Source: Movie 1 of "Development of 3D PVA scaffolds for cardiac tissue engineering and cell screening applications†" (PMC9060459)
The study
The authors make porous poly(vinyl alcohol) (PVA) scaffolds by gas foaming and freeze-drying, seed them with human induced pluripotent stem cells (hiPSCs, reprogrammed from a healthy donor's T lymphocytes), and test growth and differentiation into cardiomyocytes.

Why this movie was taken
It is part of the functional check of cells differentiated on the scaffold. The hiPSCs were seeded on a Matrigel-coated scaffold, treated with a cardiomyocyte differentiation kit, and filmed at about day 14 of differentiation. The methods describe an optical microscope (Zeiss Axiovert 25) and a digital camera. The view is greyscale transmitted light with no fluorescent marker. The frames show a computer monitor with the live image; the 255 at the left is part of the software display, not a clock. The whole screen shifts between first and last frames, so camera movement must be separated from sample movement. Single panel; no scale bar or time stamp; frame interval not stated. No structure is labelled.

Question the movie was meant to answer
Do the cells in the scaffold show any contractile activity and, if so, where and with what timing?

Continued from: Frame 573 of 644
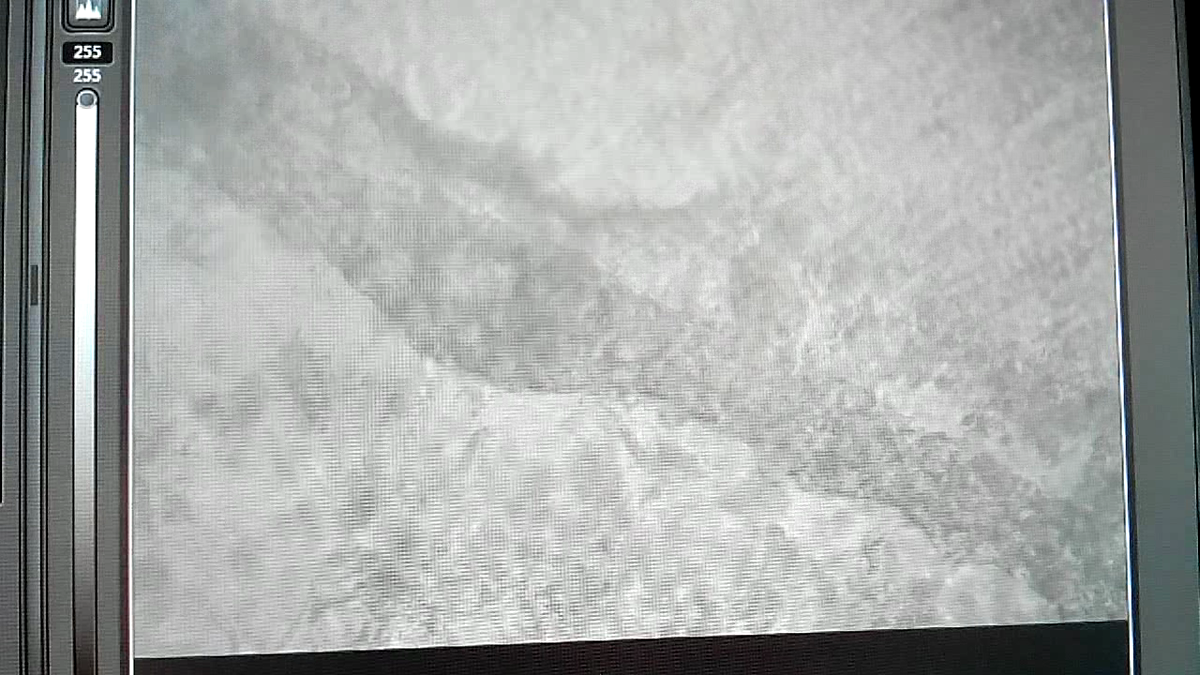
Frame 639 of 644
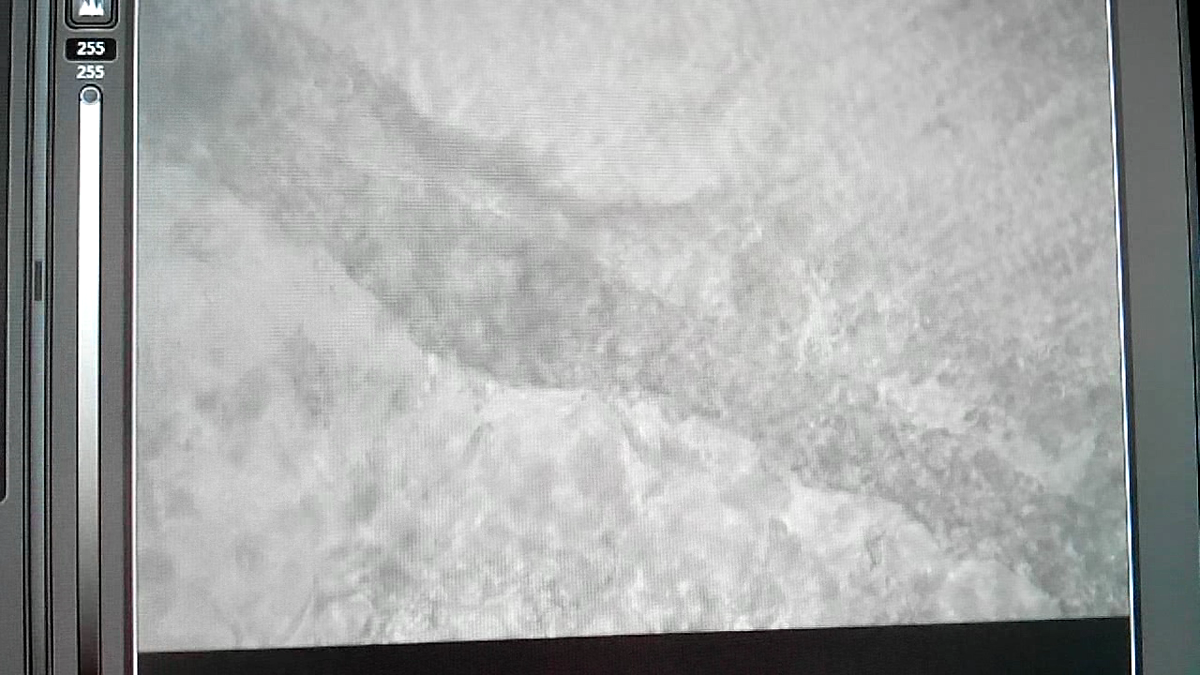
The tissue beats an eighth time and is relaxed again when the interval ends. The band is drawn toward its upper end from about frame 600, reaches full pull by about frame 607 to 613, and is close to rest by frame 633. The bright patches again move onto the band, and the pale regions stay put.

The eight onsets are about 80 to 89 frames apart, and the slow monitor refresh alone could produce that spread, so the underlying rhythm may be steadier than it looks. The band contracts for about a third of each cycle and rests for the remainder. This is spontaneous, rhythmic activity in one connected piece of tissue; no second rhythm appears elsewhere in the field. What drives it is not shown. Calcium imaging would locate where each beat starts, and troponin staining would show whether cardiomyocytes fill the band or only pull on it from one side.

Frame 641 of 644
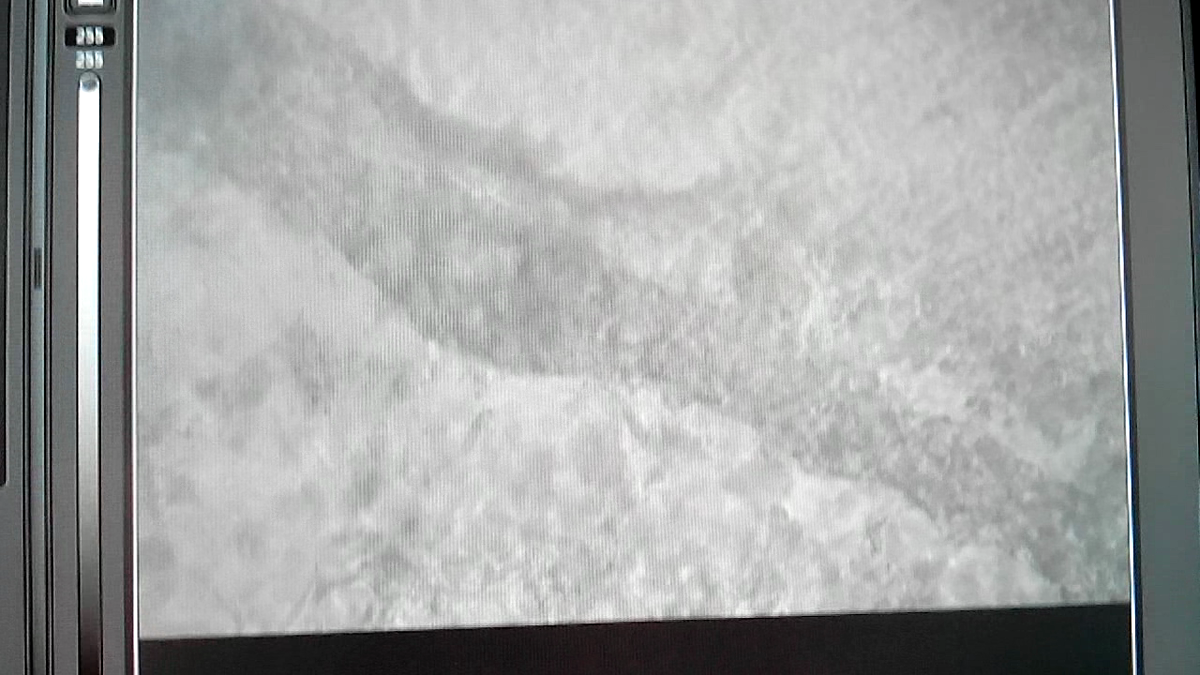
The tissue is at rest between beats, although this is the fastest displacement between compared frames so far. The dense band, the pale lobes beneath it and the bright patches near its far end all jump together by about the same amount as the screen border and the software display. The doubled "255" shows that the camera was jolted, and the softened grain is motion blur, not relaxation.

The contrast with a beat is useful. In each earlier beat the band moved along its own length while the pale regions stayed with the screen border; here nothing moves relative to its neighbours. The timing also fits rest, because only about 40 frames have passed since the eighth beat began, about half the usual gap. The pacemaking cells are presumably in diastole, with calcium too low for troponin to permit much cross-bridge pulling.

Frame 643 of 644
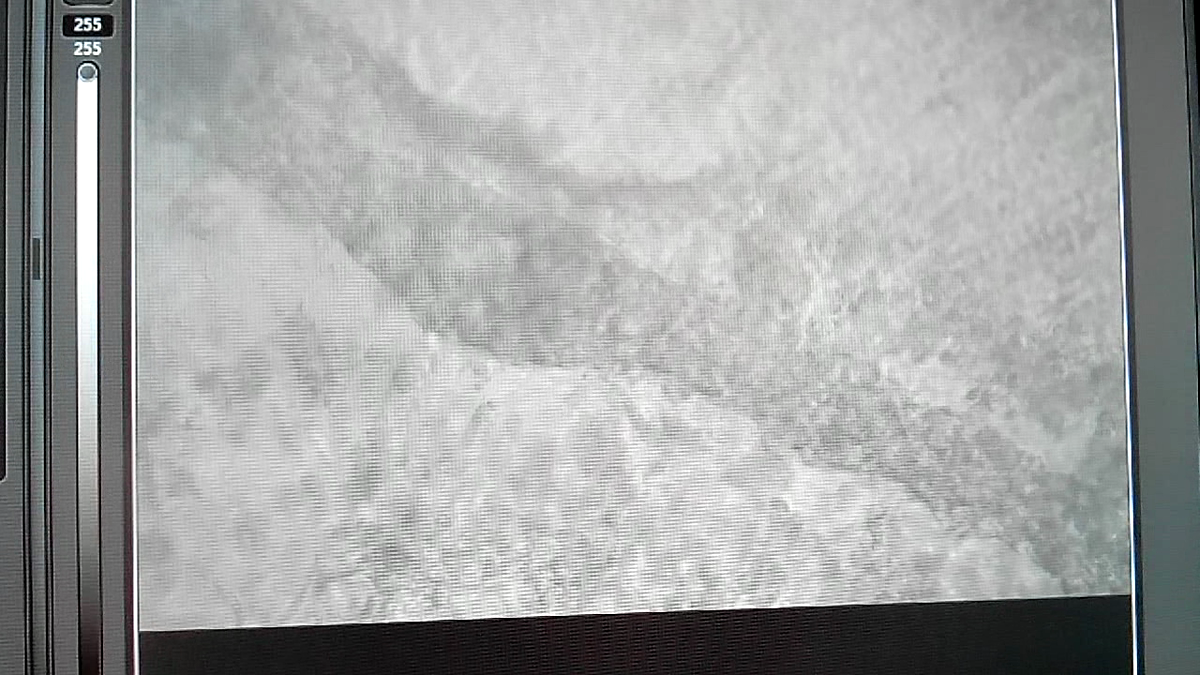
The tissue remains at rest as the camera moves further. The dense band's lower margin, the pale lobes beneath it and the bright patches near its far end shift with the screen border and the now-sharp "255". Once that shift is allowed for, the band is in its relaxed position, and the stronger grain is monitor interference.

The stillness is expected at this point in the cycle. A full gap between onsets has been 80 to 89 frames, and only about 43 have passed since the last beat began, so the next is not yet due. The long diastole is itself informative: the band comes back to the same relaxed shape after every beat, so its cells are clearing calcium and letting go fully enough for the matrix to restore their length. These two frames add nothing about rate or strength.

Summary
The system is hiPSC-derived cells in a Matrigel-coated PVA scaffold, at about day 14 of cardiac induction. In other young hiPSC-cardiomyocytes, calcium entering through L-type channels and released from the sarcoplasmic reticulum drives each transient (PMC3069979). Troponin then lets myosin pull on actin, and calcium reuptake relaxes the cell. Integrins would pass that pull to the matrix, and gap junctions would spread the excitation.

The dense oblique band beats. In eight separate events it is pulled along its own length toward its upper end and recoils to the same place, while the pale regions beside it stay with the screen border. The movement is small, at most about 2 to 3% of the band's width, and is hidden by camera drift unless that is allowed for. The fast jump at frames 639–643 moves the software display too, so it is a camera jolt between beats.

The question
Yes, there is contractile activity. It lies in the dense band and the tissue just above its far half, and is strongest in the granular part beneath the bright patches. Onsets fall near frames 10, 98, 188, 268, 348, 430, 516 and 600, so the gaps are 80 to 89 frames (mean about 84). Each twitch lasts about 27 to 34 frames, a third of the cycle. At 30 frames per second, an assumption, that is about 21 beats per minute and about one second per twitch. The live image refreshes only about every nine frames, so finer timing is unreliable. Strength varies by about 15% without a clear trend. The movement fits cardiomyocytes but does not identify the cells.

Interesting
The upper half of the band slides almost as one piece, while a short segment near the bright patches shortens by up to about 1% and the tissue beyond it stretches. Strong cells may be pulling on weaker or passive neighbours, with some force anchored outside the field. I am confident of the pattern but not of its cause; out-of-plane motion could contribute. Calcium imaging over a wider field, with embedded beads, would test it.

Averaged over the eight beats, the bright patches move first and recover first, and the upper end lags by about three frames at onset and about six in relaxation. Excitation may start near the patches, or the upper end may be more heavily loaded or slower to relax. My confidence in the lag is moderate, given the slow refresh. Fast voltage or calcium imaging would decide.

The dark clumps in the paler region do not measurably move. They could be non-cardiac cells, dead cells, uncoupled cells or scaffold texture. Live/dead and troponin staining, with electrical pacing, would separate these.

